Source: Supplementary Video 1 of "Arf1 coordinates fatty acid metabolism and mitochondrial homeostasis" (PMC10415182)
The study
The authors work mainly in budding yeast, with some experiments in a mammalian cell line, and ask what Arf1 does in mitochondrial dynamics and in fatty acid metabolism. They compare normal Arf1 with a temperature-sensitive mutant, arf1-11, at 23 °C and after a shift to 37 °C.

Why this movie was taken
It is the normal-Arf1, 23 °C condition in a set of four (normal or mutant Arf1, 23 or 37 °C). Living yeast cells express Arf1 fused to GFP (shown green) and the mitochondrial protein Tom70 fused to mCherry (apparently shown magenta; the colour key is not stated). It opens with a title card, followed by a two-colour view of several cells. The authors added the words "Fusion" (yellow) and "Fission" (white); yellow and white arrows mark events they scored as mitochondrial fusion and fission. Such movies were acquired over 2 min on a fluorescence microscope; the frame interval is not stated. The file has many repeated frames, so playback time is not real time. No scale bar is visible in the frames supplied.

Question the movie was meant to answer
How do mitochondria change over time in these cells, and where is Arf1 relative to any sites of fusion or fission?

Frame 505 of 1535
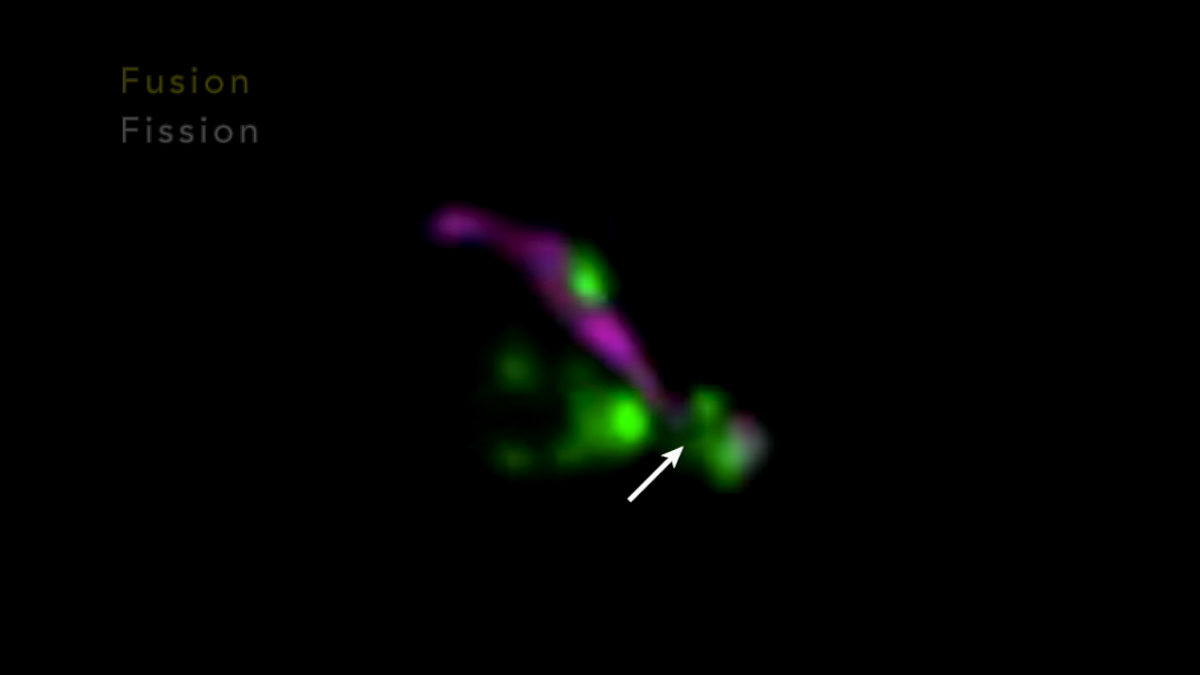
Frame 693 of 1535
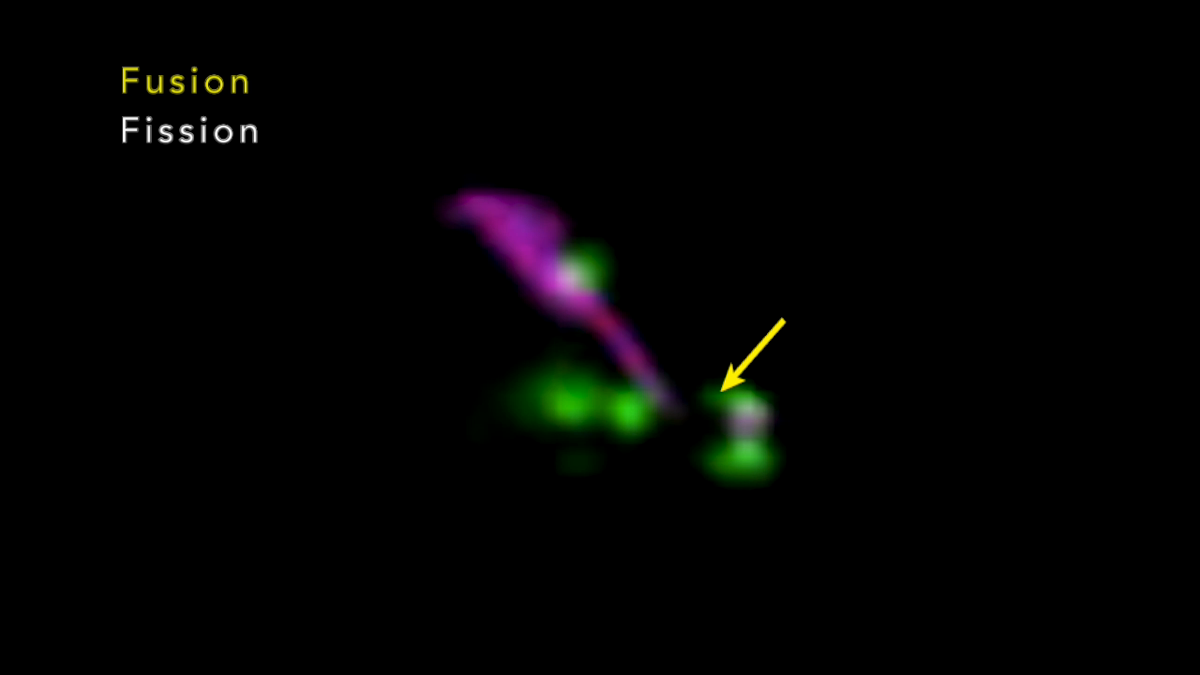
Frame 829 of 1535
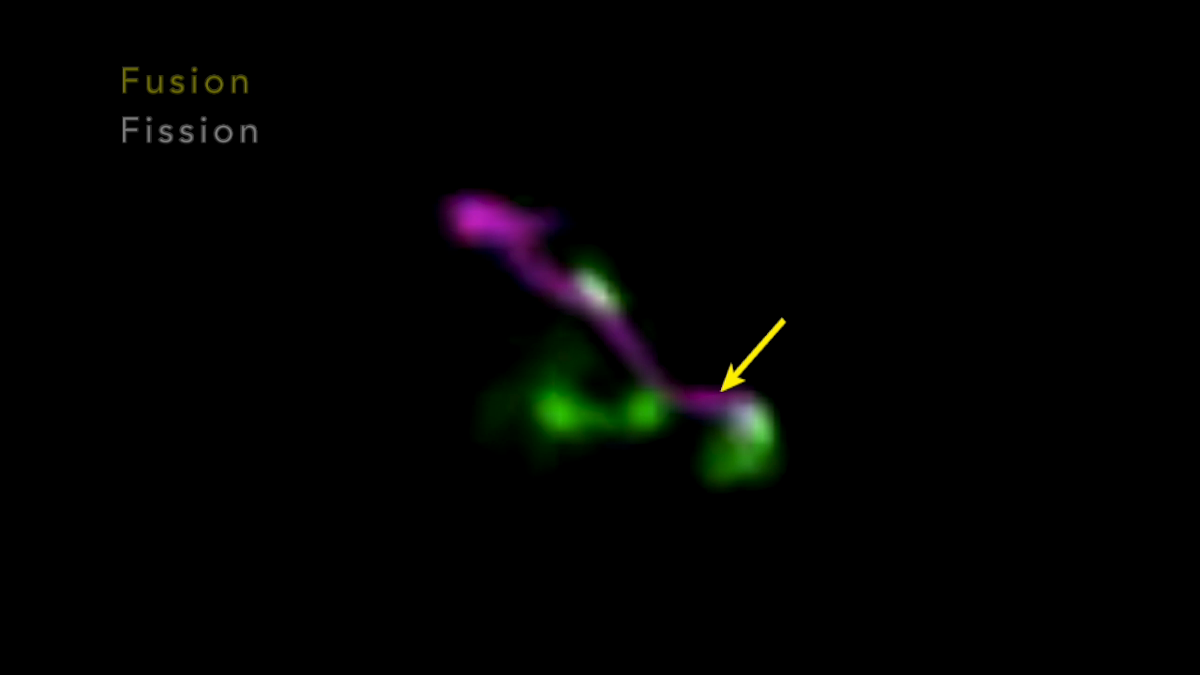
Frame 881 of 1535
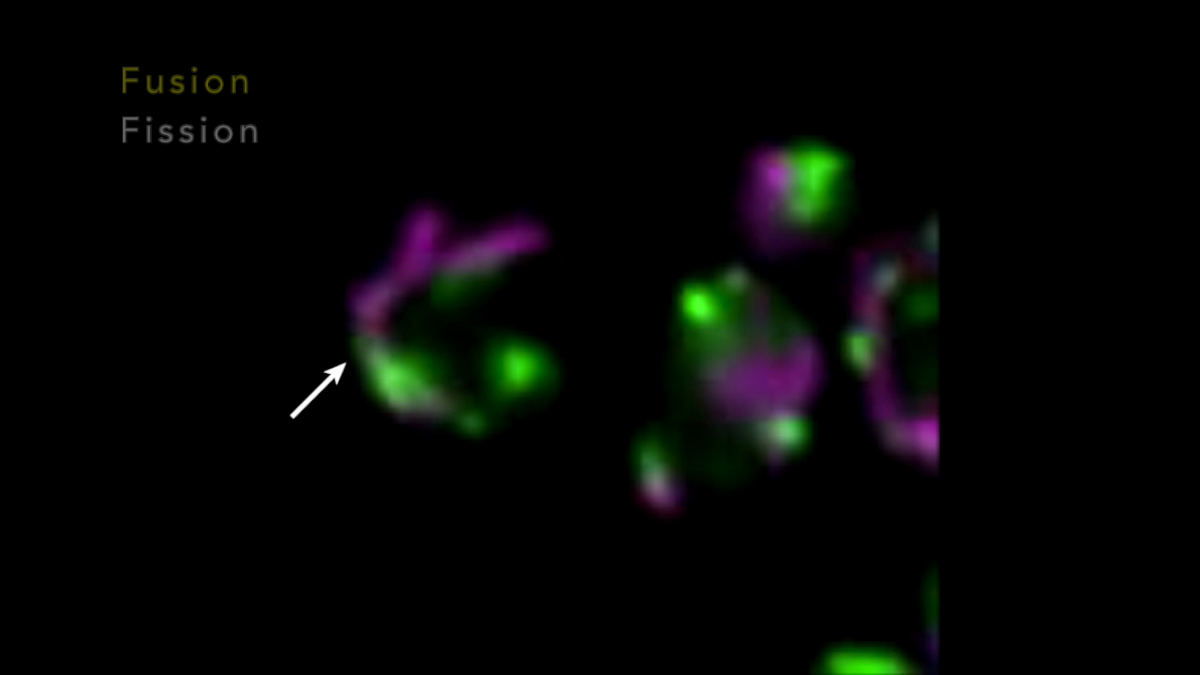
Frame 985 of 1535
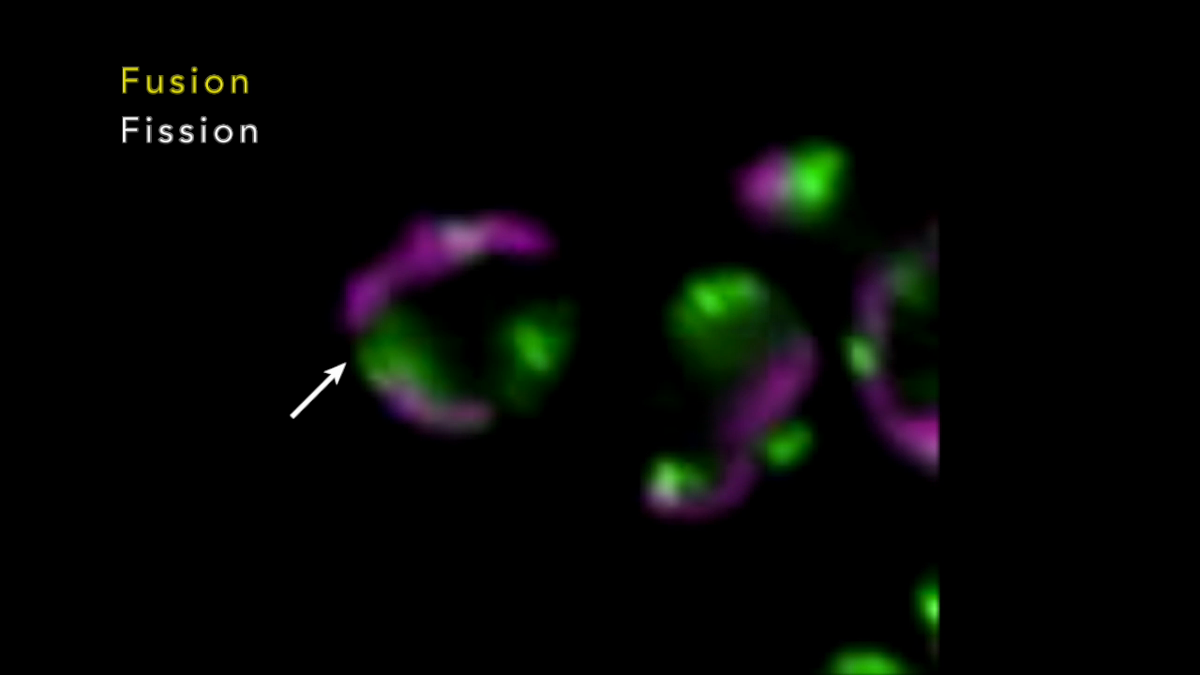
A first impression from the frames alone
Mitochondria part and rejoin at nearly the same place within one short recording. Frames: in the second recording a thin Tom70 link is present near 572-616, open at 659-703, and back along nearly the same path at 747-829. In the third, a continuous outline (881-921) opens by 965 and is continuous again by 1205. Established: yeast fission needs Dnm1 and outer-membrane fusion needs Fzo1, and these are usually treated as independent events. Inference: daughter ends may be held close by a cortical or ER tether and re-fused there, or a thread below detection may persist and refill. The second option would mean that events scored as fission then fusion are reversible thinning.

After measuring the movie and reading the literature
Yeast mitochondria part and rejoin near one spot
At four of five closely examined sites in yeast movies, two stretches of mitochondrion visibly separated and came together again near the same place within about two minutes, but flat images cannot tell true cutting and re-fusion from a thin or tilted thread that was never cut.

What would settle this finding, a marker of matrix exchange, Dnm1 or Fzo1 perturbation, and volume imaging, is missing from these movies and could not be tested. What can be checked is whether two mitochondrial ends visibly part and rejoin near one place. They do, at four of the five sites examined closely.

Supplementary Video 1 supplies two. Each recording has 44 distinct images, about 2.7 s apart if they span the stated 2 min. I measured the brightest unbroken Tom70 path between the pieces. In the second recording the pieces start apart (0-3, against tubule peaks of 154-199), join briefly with flicker at 580-610 (14-45), part for about 45 s (0-8), and rejoin at 760-829 (41-63). In the third, a continuous outline (39-52) opens for about 80 s (0-9) and is continuous in only the last three images (34-72). The gap reaches an estimated 1.2 micrometres. Frames 1209-1533 are a replay.

Elsewhere, an arf1-11 site at 23 C opens, partly closes and reopens. A normal-Arf1 site at 37 C does so by eye. A wild-type break in Video 5 stays open to the end of its clip, and the measure detects it. All sites were chosen by the authors, so no frequency follows.

The cause is untested. The recording-3 gap is wide, and whole-cell Tom70 shows no gross loss, which favours real separation. Against it, both colours dip together inside the second-recording gap; the link flickers between successive images; the background is clipped to zero; and in the third recording the tubule peak dims and recovers, with whole-cell Tom70 rising about 12%, as the gap closes. Methods passages give z-stacks for the HeLa time-lapse but not for these yeast movies. I put real fission plus re-fusion in at least one Video 1 cycle at about 0.45, out-of-plane movement or overlap at 0.35, and a persistent thread at 0.15. No tether is needed: few other ends are near.

The authors' arrows already mark fission then fusion at the second-recording gap. Fig. 1e and Extended Data Fig. 1A stop at 60 s, before the third-recording cell rejoins, and no passage read discusses same-site rejoining. The nearest paper opened, PMC3359327, reports fission followed by fusion as the commonest sequential pattern in HeLa and MEF cells. What remains is a few yeast examples near one site, and a caution that events counted in flat movies may be linked, or may not be cuts.

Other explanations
(1) A segment tilts or moves out of the focal plane and returns, or ends overlap without fusing: about 0.35. For: 2D display, joint dip at 664-670, flicker at 580-619, peak recovery and +12% whole-cell Tom70 at closure in recording 3. Against: the gap far outlasts the dip, and total Tom70 is otherwise steady.
(2) A Tom70-poor or sub-threshold thread persists and refills (reversible thinning): about 0.15. For: clipped background; faint residue in unsubtracted red at 505-574; stable Dnm1 constrictions known in respiring yeast (PMC12215465). Against: the measured link is 0 in many gap images, and a thread would have to span about 1 micrometre.
(3) An ER or cortical tether holds the daughter ends for re-fusion: about 0.05. Untested, no tether is labelled. Indirectly for: ERMES marks yeast division sites and Gem1 is needed for ends to separate (PMC3654481). Against: ends separate by up to 81 px and need no tether to meet, because few other ends are near.
(4) Splice or replay artefact for the events themselves: rejected. Images change throughout both intervals; only 1209-1533 is a replay.

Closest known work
Nearest, opened (passages): PMC3359327. Fission followed by fusion (Fi-Fu, 'run and kiss') in HeLa and MEF cells within tens of seconds; the most frequent sequential pattern (0.41 in HeLa). Same: the paired sequence. Differs: mammalian cells, 15 s sampling; passages read do not test return to the same site. Left as new: only four yeast examples near one site, of unproven membrane status.
PMC3654481 (opened, passages): yeast ERMES-marked constrictions resolve into two tips in 15-60 s, and persist in gem1 deletion. Same organism and time scale; re-fusion at the site is not reported in the passages read.
PMC12215465 (opened, passages): stable Dnm1 constrictions in respiring yeast; bears on the persistent-thread rival.
PMC9725753 (abstract only): ER contact nodes gather fission and fusion machinery, which undercuts the premise that the two are independent.
PMC11078399 (abstract only): yeast Fzo1 contacts with peroxisomes regulate fusion.

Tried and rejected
Global focus or bleaching in recording 3: in a narrow box Tom70 fell from about 10 to 6 and recovered at rejoining; the whole-cell region removed most of this, leaving a rise of about 12% at closure. The right-hand control region in a check read 0.0 throughout and is void. A bleed factor of 0.27 was too strong; measured red/green is 0.14-0.16 and blue/green 0.00-0.02, so 0.18 and 0.03 were used. The first Video 5 measure was invalid because the path could go round the ring; a local box caught the visible break. The Video 3 path is not purely local and also senses a second break nearby. Rejoining against chance by distance could not be tested: too few ends, sites selected by the authors.

